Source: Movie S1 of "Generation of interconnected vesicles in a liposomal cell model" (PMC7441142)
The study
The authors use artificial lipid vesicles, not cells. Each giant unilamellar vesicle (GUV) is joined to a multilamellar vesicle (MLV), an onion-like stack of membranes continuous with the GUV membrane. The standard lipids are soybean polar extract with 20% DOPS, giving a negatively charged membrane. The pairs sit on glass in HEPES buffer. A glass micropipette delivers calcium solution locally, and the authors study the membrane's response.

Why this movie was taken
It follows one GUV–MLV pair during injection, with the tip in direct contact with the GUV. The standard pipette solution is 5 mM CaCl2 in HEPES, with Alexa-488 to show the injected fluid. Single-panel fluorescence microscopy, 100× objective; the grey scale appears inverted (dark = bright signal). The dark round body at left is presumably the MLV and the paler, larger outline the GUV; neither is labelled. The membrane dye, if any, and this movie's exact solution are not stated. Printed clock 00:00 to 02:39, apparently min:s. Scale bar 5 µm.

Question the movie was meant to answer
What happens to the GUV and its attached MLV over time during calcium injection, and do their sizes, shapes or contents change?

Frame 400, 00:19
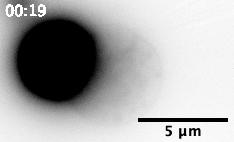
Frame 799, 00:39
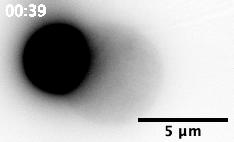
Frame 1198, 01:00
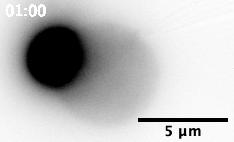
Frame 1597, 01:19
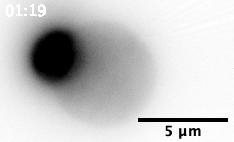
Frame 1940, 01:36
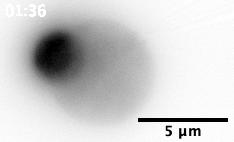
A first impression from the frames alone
The MLV loses most of its dyed membrane after tip contact while the GUV gains contents but little size. Seen: the MLV saturated outline is nearly steady until contact, then narrows almost steadily from about 4.9 µm to below 3 µm by 01:12. The MLV ends as an unsaturated body about 1.9 × 2.3 µm across. The GUV changes from an empty-looking contour to an evenly filled disc with only modest growth. Inference: lipid drawn from the stack is stored as folded membrane inside the GUV, a size-neutral uptake. Caveat: a threshold outline inside a decaying halo also shrinks steadily when the source simply dims, so bleaching and glare inflate the apparent shrinkage.

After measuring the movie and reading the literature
Lipid store fades and shrinks less than shown
In one artificial vesicle pair, the attached stack of membranes fades and appears to shrink while the vesicle fills with stained material, as the authors already report, but saturation, glare, fading and focus make the shrinkage look larger and better timed than the images can prove.

This is one vesicle pair in one movie, with no control movie. The tests that would settle the matter (an untouched pair, contact without calcium, unsaturated images) cannot be run. The only internal control, the seconds before contact, went against the claimed timing.

The giant vesicle is joined to an onion-like membrane stack, and calcium solution is injected where a pipette touches it. A dark strand appears at the contact point at frames 85-97. The interior then fills: its glare-corrected signal rises from about -6 to 47 grey levels by frame 697 and 58 by frame 1297. Meanwhile the stack's saturated outline narrows from about 4.8 to 3.1 µm by frame 1483. The vesicle itself grows modestly, from about 5.3 to 6.0 µm at frame 2473 by a crude fit.

Two parts of the first description fail. The outline was already narrowing before contact at about 0.02 µm/s, against 0.0285±0.010 in matched later windows. Glare was flatter before contact, so a change at contact remains possible, but the settled baseline lasts about 1.5 s. The final size depends on focus: refocusing at frames 2563-2575 enlarged the apparent radius from 1.00 to 1.36 µm, giving a sharp body about 2.5 by 2.9 µm.

Does the stack truly shrink? Results conflict. With a blurred late template, a body of fixed size made 8.6 times brighter fits the early image best; with a sharp template, enlargement wins. A clipped-sphere model prefers an early radius of about 2.0 µm against 1.3-1.6 µm late, but also needs a three- to fourfold fall in brightness per volume, its early and late ranges overlap slightly, and its late fits are poor. The fair reading is some shrinkage, smaller than the outline suggests, plus considerable dimming. Late core brightness and size fall together, but defocus could cause that.

The paper already gives the biology. It says vesicle formation ends with depletion of the stack and cites Movie S1, and Fig. 1 draws connected vesicles filling the interior. All three figures and all four supplement pages were viewed; none plots stack size or a lipid budget. The nearest other paper opened, PMC3211838, inflates a single vesicle inside another from a pipette.

Seen: fading, narrowing and filling in one pair. Inferred: lipid depletion, about 80%. Untested: that calcium caused it, that the lost lipid is in the interior, and that it is stored as folded membrane. Pipette dye could supply the interior signal. What remains new is a caution about measurement, not new biology.

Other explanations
1. Dimming (bleaching) with little true shrinkage, read through clipped glare. For: fixed-size template fit and narrowing before contact; fitted amplitude falls 3-4 fold. Against: glare loss slows from 2.8% to 1.4% per s and the unsaturated core loses 0.78% per s at frames 2641-3121, so bleaching would need more than one rate or changing light; the sphere model disfavours a fixed 1.3 µm body early. About 15% as the whole cause; very likely a large contributor.
2. Focus drift. Seen: refocusing changed apparent radius by about a third in 12 frames. Under 5% as the whole cause, since the trend is smooth over 100 s; it may explain the final 25 s.
3. Lumen signal is Alexa-488 from the pipette, not membrane dye. The standard injectate contains it. The rim and MLV were visible before contact, and the pipette appears only as faint pale lines, which lean against it. Not excluded, about 20%; it is compatible with depletion but would remove the lumen as evidence about lipid.
4. Some lipid goes elsewhere than the GUV. No positive evidence: after glare correction the lumen keeps gaining to frame 1297 (47 to 58). About 4%.

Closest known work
PMC7441142 (source, opened and read): nearest; same movie, same claim that the MLV is depleted to feed vesicles filling the GUV. What is left as new: only the measurements and their limits, no new biology.
PMC3211838 (opened, selected passages): a small vesicle inflated from a micropipette inside a mother vesicle and joined by a nanotube; similar geometry, no calcium-driven chain or reservoir depletion in those passages.
PMC6510758 (opened, selected passages): giant bilayers attached to a lipid reservoir on microspheres; same reservoir idea, different system.
PMC10859933 (not opened, abstract opening only): osmotic cycles drive GUV surface-area regulation; different trigger.
The authors' earlier contactless-calcium tubulation study (source reference 20) was not found by search and not opened.

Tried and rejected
Pre-contact seconds as a no-contact control: about 1.5 s of settled focus; narrowing was not clearly slower than after contact. Frames after 3130 as a no-injection control: core slope 0.000±0.005 (frames 3133-3187) or -0.008±0.003 per s (3145-3187), too few frames and the GUV shifts. Halo ratio at fixed pixels: about 2.1 to 1.8, contaminated by GUV and debris. Template magnification: the answer reversed with template focus. Sphere model: favours a larger early body plus strong dimming, but is simplified and fits late frames poorly. An apparent stall in lumen filling (60 to 68 uncorrected) was weakened by glare correction. An argument that bleaching explains at most about 30% of the early loss was withdrawn: it assumes one bleaching rate and the sphere model contradicts it. A dye budget was dropped because the early MLV is clipped.

